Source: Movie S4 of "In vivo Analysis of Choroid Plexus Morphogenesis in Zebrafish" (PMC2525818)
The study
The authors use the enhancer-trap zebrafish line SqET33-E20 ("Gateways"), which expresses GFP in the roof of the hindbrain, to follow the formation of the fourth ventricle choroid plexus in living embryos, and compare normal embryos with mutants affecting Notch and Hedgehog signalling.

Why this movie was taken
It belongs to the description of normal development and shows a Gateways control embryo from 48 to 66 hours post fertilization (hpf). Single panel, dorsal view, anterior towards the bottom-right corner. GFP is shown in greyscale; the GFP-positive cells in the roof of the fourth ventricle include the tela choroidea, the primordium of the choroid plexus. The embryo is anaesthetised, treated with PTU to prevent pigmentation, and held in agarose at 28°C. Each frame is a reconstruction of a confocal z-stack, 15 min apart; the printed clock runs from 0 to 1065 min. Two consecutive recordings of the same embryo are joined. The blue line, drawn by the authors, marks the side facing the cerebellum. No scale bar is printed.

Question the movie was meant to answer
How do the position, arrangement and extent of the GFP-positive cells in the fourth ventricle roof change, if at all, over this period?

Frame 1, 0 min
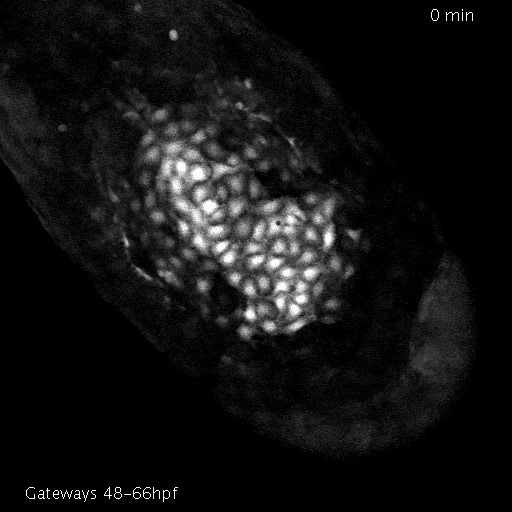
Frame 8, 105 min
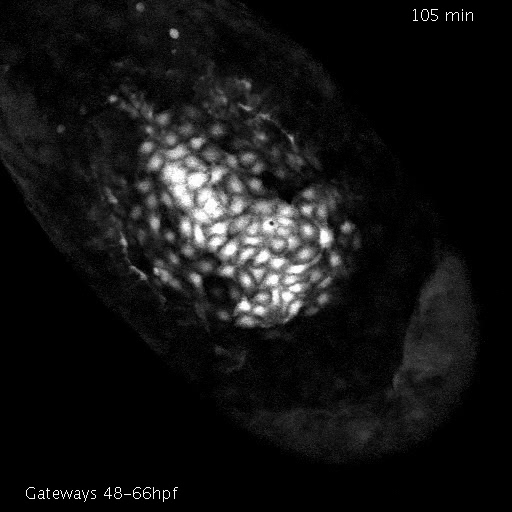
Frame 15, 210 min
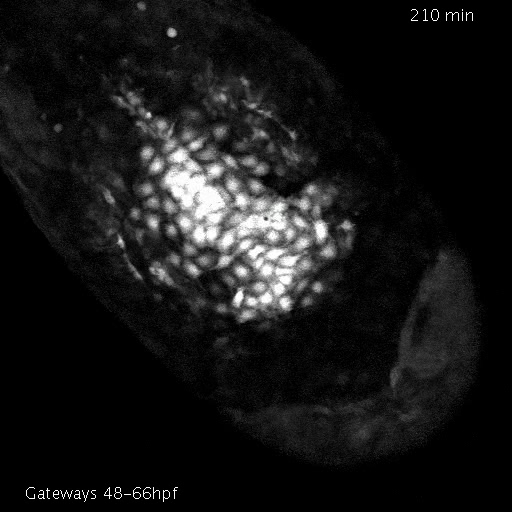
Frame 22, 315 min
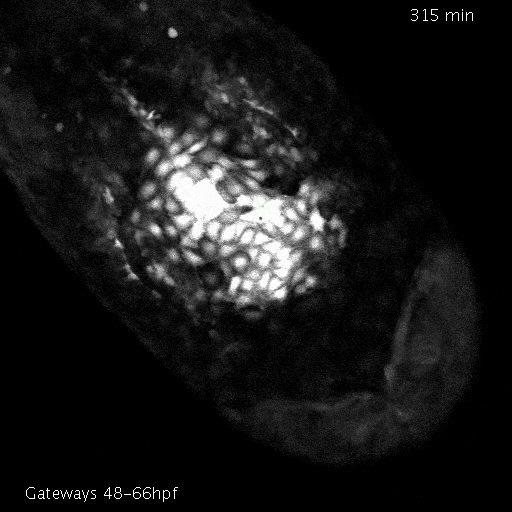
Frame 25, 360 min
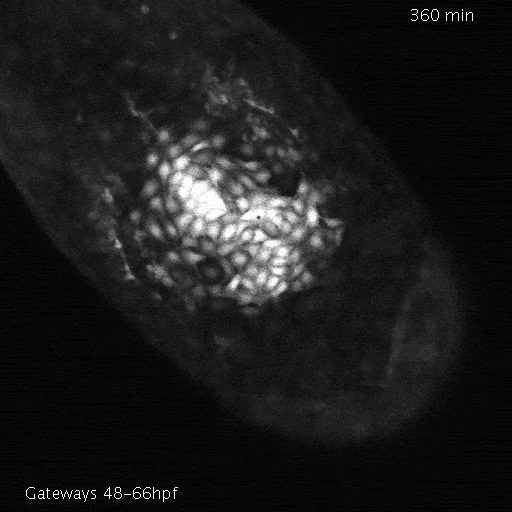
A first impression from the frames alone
The plexus primordium condenses mainly by shortening along the head-tail axis, with little narrowing toward the midline. Seen: cells followed throughout end about half as far apart along the head-tail axis and about four fifths as far apart across it (my notes). Between about 150 and 330 min many front cells lie elongated across the axis. Known: head-tail movement of these cells is described for this tissue; the imbalance between axes is the less expected part. Inference: classical convergent extension would lengthen one axis while narrowing the other. Here one axis shortens without matching widening, so area must be lost to thickening, curving or apical constriction, or the sheet is pushed by tissue ahead of it. Cells elongated across the shortening axis fit passive compression as well as active contraction.

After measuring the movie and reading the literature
Brain-roof sheet shrinks mostly from head to tail
In one living zebrafish embryo, the sheet of cells that becomes the hindbrain's fluid-making organ shrank to under half its length from head to tail but only to about two thirds to three quarters of its width, and part of the lengthwise shortening was shared with the tissue beside it.

First, what failed or could not be tested. Front cells are not measurably elongated across the axis at 150-330 min; a lean appears at frames 28-43 with intervals reaching no effect, while nearly the same method finds crosswise cells in the smu movie. Mechanism is untested: there is no 3D data, membrane marker or tension measurement, and there is one wild-type embryo in this phase.

What is seen: the roof of the zebrafish fourth ventricle begins as a long oval of GFP-positive cells and ends as a rounded cluster, shrinking unequally. Well-tracked cells (31 of 71) end at 0.46 of their spacing along the head-tail axis and 0.76 across; all 71 give 0.45 and 0.65. Backward tracking (0.48/0.68, 47 of 49) and an untracked mask (0.54/0.76) agree, and a synthetic test shows that the tracker neither invents nor hides such a bias. The joint between recordings contributes little. The width still falls by a quarter to a third, so 'little narrowing' overstates.

The surroundings change the reading. Tissue on both sides also shortens along the axis, to about 0.70, and widens. Corrected for flank shortening, the sheet's own head-tail change is about 0.65, close to its width change, so much of the directional bias is either shared by the hindbrain roof or imposed on it by the sheet. The streak behind lengthens and the gap in front widens; inward pulling fits both, but growth of these tissues could too. In mib the middle patch shrinks to 0.54/0.69 (20 of 41 tracks) beside dark tissue, which makes pushing less likely. Whole-sheet cell aspect at frame 37 (0.97, n=34) differs from the tissue's 0.73, against simple squashing on average; in the front half (n=9) it is not excluded. Bending is unlikely as the main cause: at 72 hpf a published sagittal section is nearly flat with tall cells, in another embryo.

The same sign appears in 3 of 3 other movies, none a true replicate: wild type at 36-48 hpf (0.72/1.10, 91 of 111 cells), mib, and smu (0.72/0.84). The early onset is the least expected part, since the paper describes little relative movement then; recruitment and tilt could contribute.

The source paper states movement along both axes toward the ear level and its Fig 1C-D shows the oval becoming a disc. The companion paper describes these cells as migrating along the anterior-posterior axis. New here are the measurement, the flank comparison and the onset: a modest quantitative extension of known coalescence.

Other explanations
(a) Push from tissue in front (growing cerebellum), about 15%. For: front edge moves caudally and the gap ahead widens from about 87 to 130 px (by eye), as growth there would give; front-half cells lean crosswise. Against: both ends converge; tissue behind is not compressed; the mib patch shrinks beside dark tissue. Not excluded for the front half.
(b) Head straightening or pitch change shortening everything along AP, about 20% as main cause, likely contributor. For: flanks 0.68-0.72. Against: tectal line to streak falls only from about 390 to 345 px (by eye).
(c) Bending or tilt losing length in projection, <5% as main cause: Fig 4 D1 is nearly flat sagittally, D3 is the curved one. Not tested in this embryo.
(d) Convergent extension with axes swapped: at 48-66 hpf there is no widening; at 36-48 hpf ML is 1.01-1.10, too little to balance the AP loss.
(e) Tracking, splice or gain artefact, <3%: synthetic control, backward tracking and masks agree.
(f) Width held by attachment to lateral r5 cells: fits ML-stretched flanks and the text's close contact; untested.

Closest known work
Nearest: PMC2528000 (passages opened), companion paper: Gateways cells "migrate along the anterior posterior axis at the midline, coalesce", from rhombomeres 2-6 at 48-72 hpf. Same: AP-directed coalescence of these cells. Left as new: the size of the AP/ML imbalance, the flank comparison, the cell-aspect check, the earlier onset.
PMC2525818 (source, opened): AP and ML coalescence in words and images, unquantified.
PMC4226144 (passages opened): another line, plexus compact by about 72 hpf; no axis measurement.
PMC5770639 (passages opened): Gateways line, other periventricular organs; no strain data in passages read.
Searches 24, 25, 31, 32, 38 found no strain measurement of this sheet (titles and abstracts of open papers only).

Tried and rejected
Measurements against the reading: front-cell elongation not found at 150-330 min; flanks share AP shortening, and relative to flanks (which widen in ML) the sheet's narrowing would be as strong as its shortening; all-track ML is 0.65, not 0.8; smu widens (1.11) at mid-movie; front-half cell aspect cannot exclude passive flattening; S3 flanks disagree in ML.
Rejected methods: fixed-intensity mask (ML 139 to 212 px, r5 flanks merge in); mib fixed boxes, whose extent and gap barely change because other tissue is included (gap 61 to 64 px); first mib/S3 run returned nothing, repeated; segment areas; front-half aspect after frame 43 (<8 cells); core lattice over the full movie (only 184 of 501 points survive).

